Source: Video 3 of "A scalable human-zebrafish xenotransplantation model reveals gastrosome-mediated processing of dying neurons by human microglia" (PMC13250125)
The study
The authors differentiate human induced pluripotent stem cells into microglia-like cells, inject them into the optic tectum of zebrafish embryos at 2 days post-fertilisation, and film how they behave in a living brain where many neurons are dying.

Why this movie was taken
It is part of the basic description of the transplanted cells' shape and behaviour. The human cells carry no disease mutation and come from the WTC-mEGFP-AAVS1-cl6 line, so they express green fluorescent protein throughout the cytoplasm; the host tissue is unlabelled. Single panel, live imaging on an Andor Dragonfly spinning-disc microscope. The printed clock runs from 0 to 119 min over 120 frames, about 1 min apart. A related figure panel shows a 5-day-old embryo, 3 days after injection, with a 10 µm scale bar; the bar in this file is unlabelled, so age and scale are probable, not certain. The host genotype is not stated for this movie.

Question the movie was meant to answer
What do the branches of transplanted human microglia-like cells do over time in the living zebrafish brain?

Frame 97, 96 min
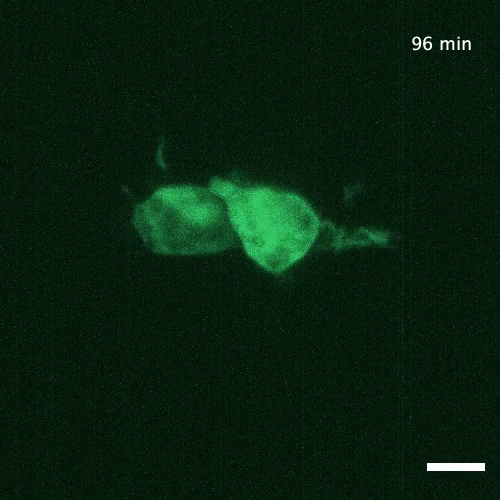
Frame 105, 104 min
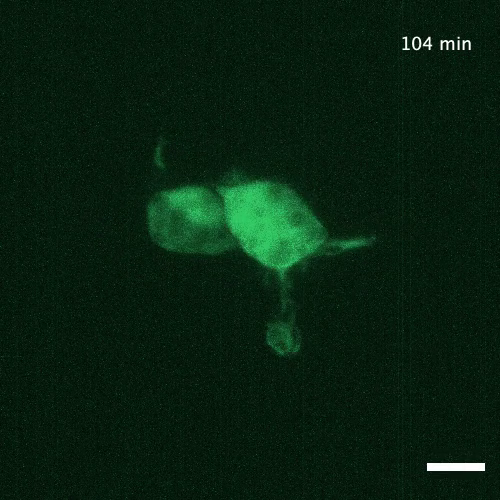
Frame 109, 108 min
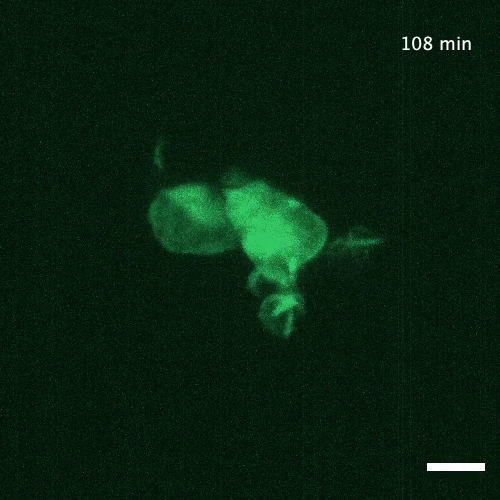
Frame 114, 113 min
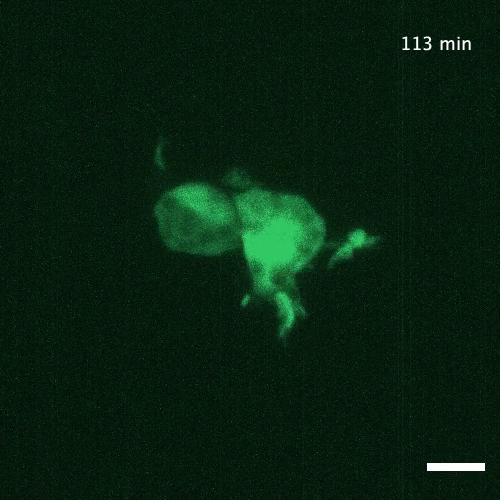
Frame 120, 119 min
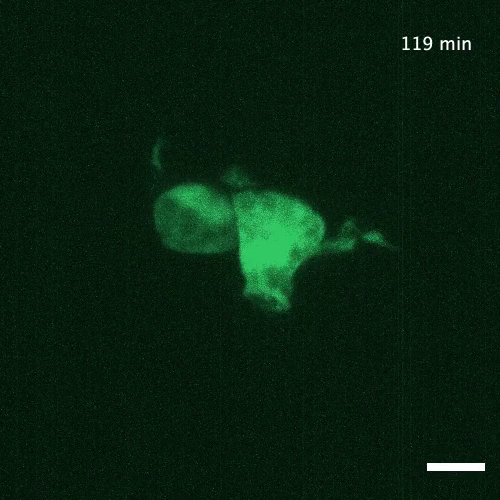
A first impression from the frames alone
Rounded tip structures keep a similar size while re-forming nearer the body, possibly one target being handled. Seen: rounded rimmed tips of about 6-7 µm appear at 104, 108 and 110 min, and a faint round veil at 112 min. The 108 and 112 min forms lie closer to the cell than the 104 min form. Bright straight or curved bars cross or flank the round forms at 108 and 112 min. Inference: similar size at changing positions would fit a membrane repeatedly moulded round one object being drawn in, then released. Ruffling or macropinocytosis would also fit and need not give a constant size. No cargo or sealing is visible.

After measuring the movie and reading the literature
Branch tip flaps reshape; no target shown
One branch tip of one transplanted human microglia-like cell forms four rounded flaps in nine minutes, but between them it changes shape and place, and neither its size nor its movement shows that the cell is handling a single object, which this one-colour movie could not reveal.

The claim of one handled object needs labelled cargo, single z-planes and a membrane or actin marker. None is in this file. The one test that could be run, uniformity of size, does not decide.

Human microglia-like cells in the fish brain keep pushing out and withdrawing branches. At one branch of one cell, the first reader saw rounded tips and asked whether one object was being handled. The tips are real: they are round in 4 of 11 frames, at 104, 108, 110 and 112 min, with bars at two of them. Their equivalent diameters are 5.9, 7.6, 7.4 and 6.0 µm, with the bar taken as 10 µm. In between lie strips, forks and bars.

Twelve lobes elsewhere or earlier on the same cell vary slightly more (18% against 14%), but not detectably (p=0.28), and 22% of random sets of four are as uniform as the four round tips. Two results speak against treating them as identical to the rest: the underside lobes are larger (p=0.041), and their spread cannot be told from that of a real labelled target in Video 7 (p=0.60). Boxes were placed by hand and frames are not independent.

Movement leans the other way. The lobe moves in, out and sideways, travelling about 31 µm for 2.8 µm net, with no trend towards the body. In Video 7, one labelled neuron drifted about 2.7 µm in 80 min while membrane covered it, left and returned, then was drawn in. That is one event, sampled every 5 min. Interior signal is mixed: three round tips are brighter inside than hollow loops on the same cell, one is equally dark.

Similar loops form on the same cell at other times, and speeds fit plotted branch movement. These loops could themselves be cups.

The source cites Video 3 only for branch dynamics and shows it in Fig. 2B, where this branch appears unremarked. Fig. 1 and Supplementary Figs 1 and 4 add no account of these tips. For labelled neurons it reports aborted cups and re-engagement. Earlier papers report about 40% aborted cups in zebrafish and cups that form and retract within minutes in mouse slices.

What is seen is a tip that reshapes. What is untested is why. Ordinary ruffling is the most likely reading, about 65%; repeated cups on one corpse, about 15%, would add little to what the paper shows. Filming labelled dying neurons each minute with full z-stacks would decide.

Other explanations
1. Repeated cups round one unlabelled dying neuron, about 15%. For: the source shows this for a labelled neuron (1 event, Video 7); size spread and scale are compatible (target 4.0-5.7 µm before capture). Against: that target drifted about 2.7 µm in 80 min while GFP around it rose and fell (8.7, 47.8, 8.8, then 64.4), then moved about 8 µm inward in 5 min, whereas the Video 3 lobe travelled 31 µm for 2.8 µm net in 12 min. One event at 5 min sampling cannot exclude minute-scale jitter.
2. Aborted cups on several corpses, about 12%. Fits the changing position; no cargo channel.
3. Macropinocytic cups, about 7%. Fits cargo-free loops; no sealing or fluid marker. A dark vacuole at the cell base in frames 114-120 is not evidence of uptake, because dark vacuoles are there at frames 77-89 too.
4. Pure imaging artefact, about 1%: structures are bright, connected and follow on between frames. Overlap of separate folds in a probable projection remains possible.

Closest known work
PMC13250125 (source, opened in passages): nearest. Same human cells abort and repeat cups on one dying neuron; there the target is labelled, here not.
PMC9674339 (opened in passages): zebrafish microglia start about 10 cups per hour, nearly 60% succeed and about 40% abort; endogenous cells, labelled corpses, 30 s sampling.
PMC7250868 (opened in passages): mouse microglia in slices form and retract cups lasting on average 5.6 (21 cups) and 8.5 min (25 cups), of diverse size; other species and preparation.
PMC8355319 (abstract only): several ruffle shapes make macropinosomes, a cargo-free route to loops.
Left as new: only that 4 rounded tips appear at one branch of one unlabelled-host cell at 1 min sampling; no new mechanism.

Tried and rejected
Automatic ring fitting found clear loops elsewhere, but at 8 of 9 underside seeds it locked onto pockets of 2.4-3.8 µm; not used to compare groups. First segmentation removed tips with the body mask; discarded. Boxed lobes replaced them. Size uniformity was then tested as the finding's own refutation test: it neither supports a fixed object nor rules one out, so my earlier use of overlap in size as evidence for ruffling is withdrawn. Searches found no direct report of macropinocytosis in zebrafish microglia, which is not proof of absence.

